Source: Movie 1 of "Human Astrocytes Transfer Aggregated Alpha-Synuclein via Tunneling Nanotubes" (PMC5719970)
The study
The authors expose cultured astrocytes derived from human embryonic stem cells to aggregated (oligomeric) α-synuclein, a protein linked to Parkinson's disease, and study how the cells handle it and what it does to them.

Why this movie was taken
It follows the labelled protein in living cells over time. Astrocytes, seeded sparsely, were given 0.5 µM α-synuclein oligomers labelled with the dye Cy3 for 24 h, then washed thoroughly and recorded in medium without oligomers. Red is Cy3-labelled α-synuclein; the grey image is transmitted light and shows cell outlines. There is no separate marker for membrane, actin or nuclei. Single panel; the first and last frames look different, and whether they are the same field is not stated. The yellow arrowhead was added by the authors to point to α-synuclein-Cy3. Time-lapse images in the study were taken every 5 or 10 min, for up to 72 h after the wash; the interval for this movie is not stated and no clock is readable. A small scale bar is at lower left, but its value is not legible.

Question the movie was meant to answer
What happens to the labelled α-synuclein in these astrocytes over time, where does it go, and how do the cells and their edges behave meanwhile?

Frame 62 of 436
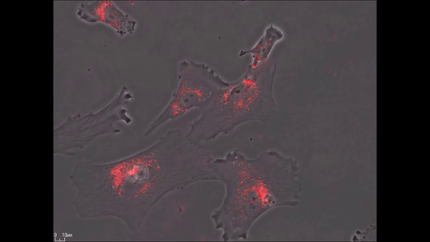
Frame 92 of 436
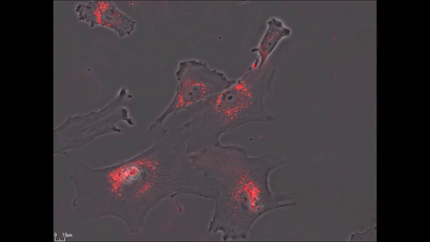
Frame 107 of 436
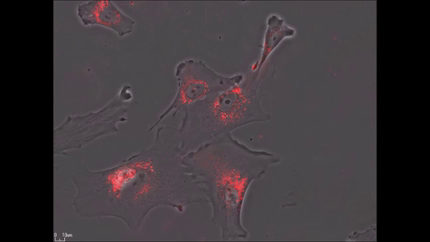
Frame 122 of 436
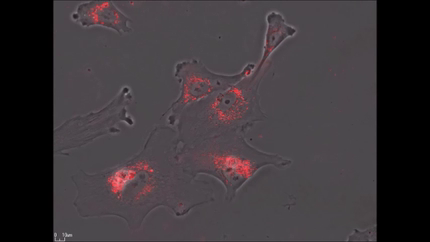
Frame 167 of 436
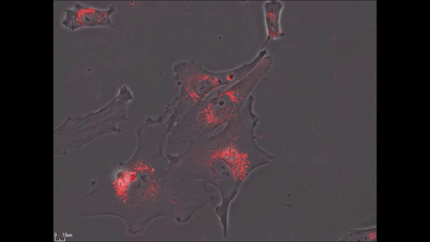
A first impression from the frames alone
One α-synuclein-Cy3 body appears to pass through three astrocytes in sequence. Seen: a Cy3 clump stays behind as the small cell leaves (62-107). It lies at the third cell's ruffled tip by 122 and beside its nucleus by 243. It is inside the outline of the cell below by 383 and among that cell's perinuclear puncta by 433. It looks like a compact body at most steps. Established: cell-to-cell transfer of α-synuclein is known, mostly as bulk transfer or through nanotubes. Inference: a recipient can become a donor of the same undigested body, so a single load could hop repeatedly and stay out of a degradative endpoint. Continuity across the apparent recording gap between 244 and 257 depends on the arrowhead.

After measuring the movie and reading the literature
One α-synuclein lump probably passed through three astrocytes
In one recording, a lump of labelled α-synuclein about 5 µm wide is left behind by one human astrocyte, appears inside a second, and after a gap in the footage a lump like it passes into a third; the authors show both hand-offs, but as separate examples, and the footage cannot prove it is the same lump throughout.

Astrocytes loaded with labelled α-synuclein pass lumps of it to neighbours. The question was whether one lump in this movie goes through three cells in turn. Two tests the claim needs cannot be run: unedited frames over the cut, and z-stacks or membrane labels to show the lump is inside. The relay rests on one body in one movie; the other recording shows a single transfer.

The movie holds 29 distinct images, each repeated about 15 times. Early on, a compact red body, roughly 5 µm wide, stays at one spot while the small donor cell crawls away, trailing a thread. A neighbouring cell's ruffled tip reaches it, and the body is next seen inside that cell's outline, approaching its nucleus. Late on, a body beside that cell's nucleus travels with it, +17 px, while the cell below hardly moves, -1 to +4 px. A dark ruffle then touches the body; one image later it lies over the lower cell and moves into its perinuclear granules. Both changes of cell are real, 2 of 2, though the first pick-up falls in about 30 missing minutes.

The link between them is weaker. At frames 256/257 the picture jumps more than anywhere else (z about 6), though a fixed speck shows the same field. Figure times imply roughly 50 unrecorded minutes (by eye). Across the cut the body changes from the right to the left side of the nucleus. Brightness cannot settle identity, and a dark companion granule that looked like a mark by eye failed an automated check. The body looks similar on both sides, and no equally good candidate was found nearby, a weak test. I put one continuous body at about 65%.

The paper names a first and second transfer but illustrates them separately as nanotube-like protrusion (Fig. 4-1A) and membrane fusion (Fig. 4A). I found no statement that they concern one aggregate or that a receiver became a giver. Neither route is shown outright. Uptake by a ruffling edge fits both at least as well, and Fig. 1-2A shows these astrocytes can engulf such bodies, but the mechanism here is untested. So is escape from digestion.

Relay has precedent: exosomes carrying tau seeds pass from a second neuron to a third. This is a plausible single new case of a known behaviour, largely visible in the source paper.

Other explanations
1. Two bodies: one digested or lost before 257 and another picked up. About 25%. For: cut, side switch, many red clusters in all cells, failed granule mark. Against: similar size and look, only credible body near the nucleus on each side.
2. Surface-riding: the body stays outside, on or between overlapping cells, at one stage or more. About 20%. For: single plane, no membrane label, overlapping cells. Against: it reaches perinuclear zones in two cells. The version in which it already belonged to the lower cell from 257 is unlikely (about 5%): it moves with the spindle cell. Riding on the spindle cell is not excluded.
3. Authors' reading: first transfer through a nanotube-like protrusion, second by membrane fusion. About 30% for a true open channel at the first. For: Fig. 4-1A shows a thread beside the body. Against: the thread marked is on the donor side; passage through a tube into the acceptor is not shown, and 11h00-11h40 is missing. Fusion is not visible.
4. Cargo is a membrane-bound cell fragment or debris carrying α-synuclein, not bare aggregate. About 35%, compatible with the best explanation. For: size, dark core, halo.
5. Image artefact (drift, bleed-through, repeated frames). Below 3%.

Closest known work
NEAREST OPENED: PMC5719970 (source): same event; both hand-offs shown and numbered. Left as new: only the reading that one body makes both, so a receiver becomes a giver (n = 1, about 65%), and the uptake-by-ruffle reading (untested).
PMC5815204 (opened, passages): tau-seed exosomes taken up by neuron B and passed to neuron C. Closest relay in neurodegeneration; exosomes in neurons, a vesicle population rather than one followed body.
PMC8173980 (opened, passages): same group; astrocytes release large αSYN-containing vesicles that microglia ingest, and attached microglia draw deposits out of astrocytes. Same kind of hand-off by uptake; different receiver, one step.
PMC8527836 (opened, passages): microglia share α-syn fibrils through cell connections and degrade them; no single body followed through three cells in the passages read.
PMC8291706 (opened; term search found no third-cell transfer): α-syn in lysosomes transferred via TNTs.
PMC1976318, PMC1988836, PMC9302974 (abstract openings only): ingested yeast moves between macrophages, including expulsion and re-engulfment.
PMC6746390 (abstract opening only): ingested conidia shuttled from neutrophil to macrophage.

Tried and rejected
Red brightness and area as identity marks: rejected, about two-fold variation between neighbouring images. Dark granule as identity mark: seen by eye, but an automated search gave inconsistent offsets after the cut and equally dark spots before it, so withdrawn. Decoy search: weakly supportive only. Body already in the lower cell from 257: not favoured, it moves with the spindle cell. Different field after the cut: rejected. Movies 2 and 3 as replicate relays: rejected, single transfer, one event. Resistance to digestion: not testable, no lysosome marker. Automatic matching of figure times: not possible, figure files are not in the sandbox; matched by eye, and early labels (10h00-10h50) do not map cleanly to images 1-7.

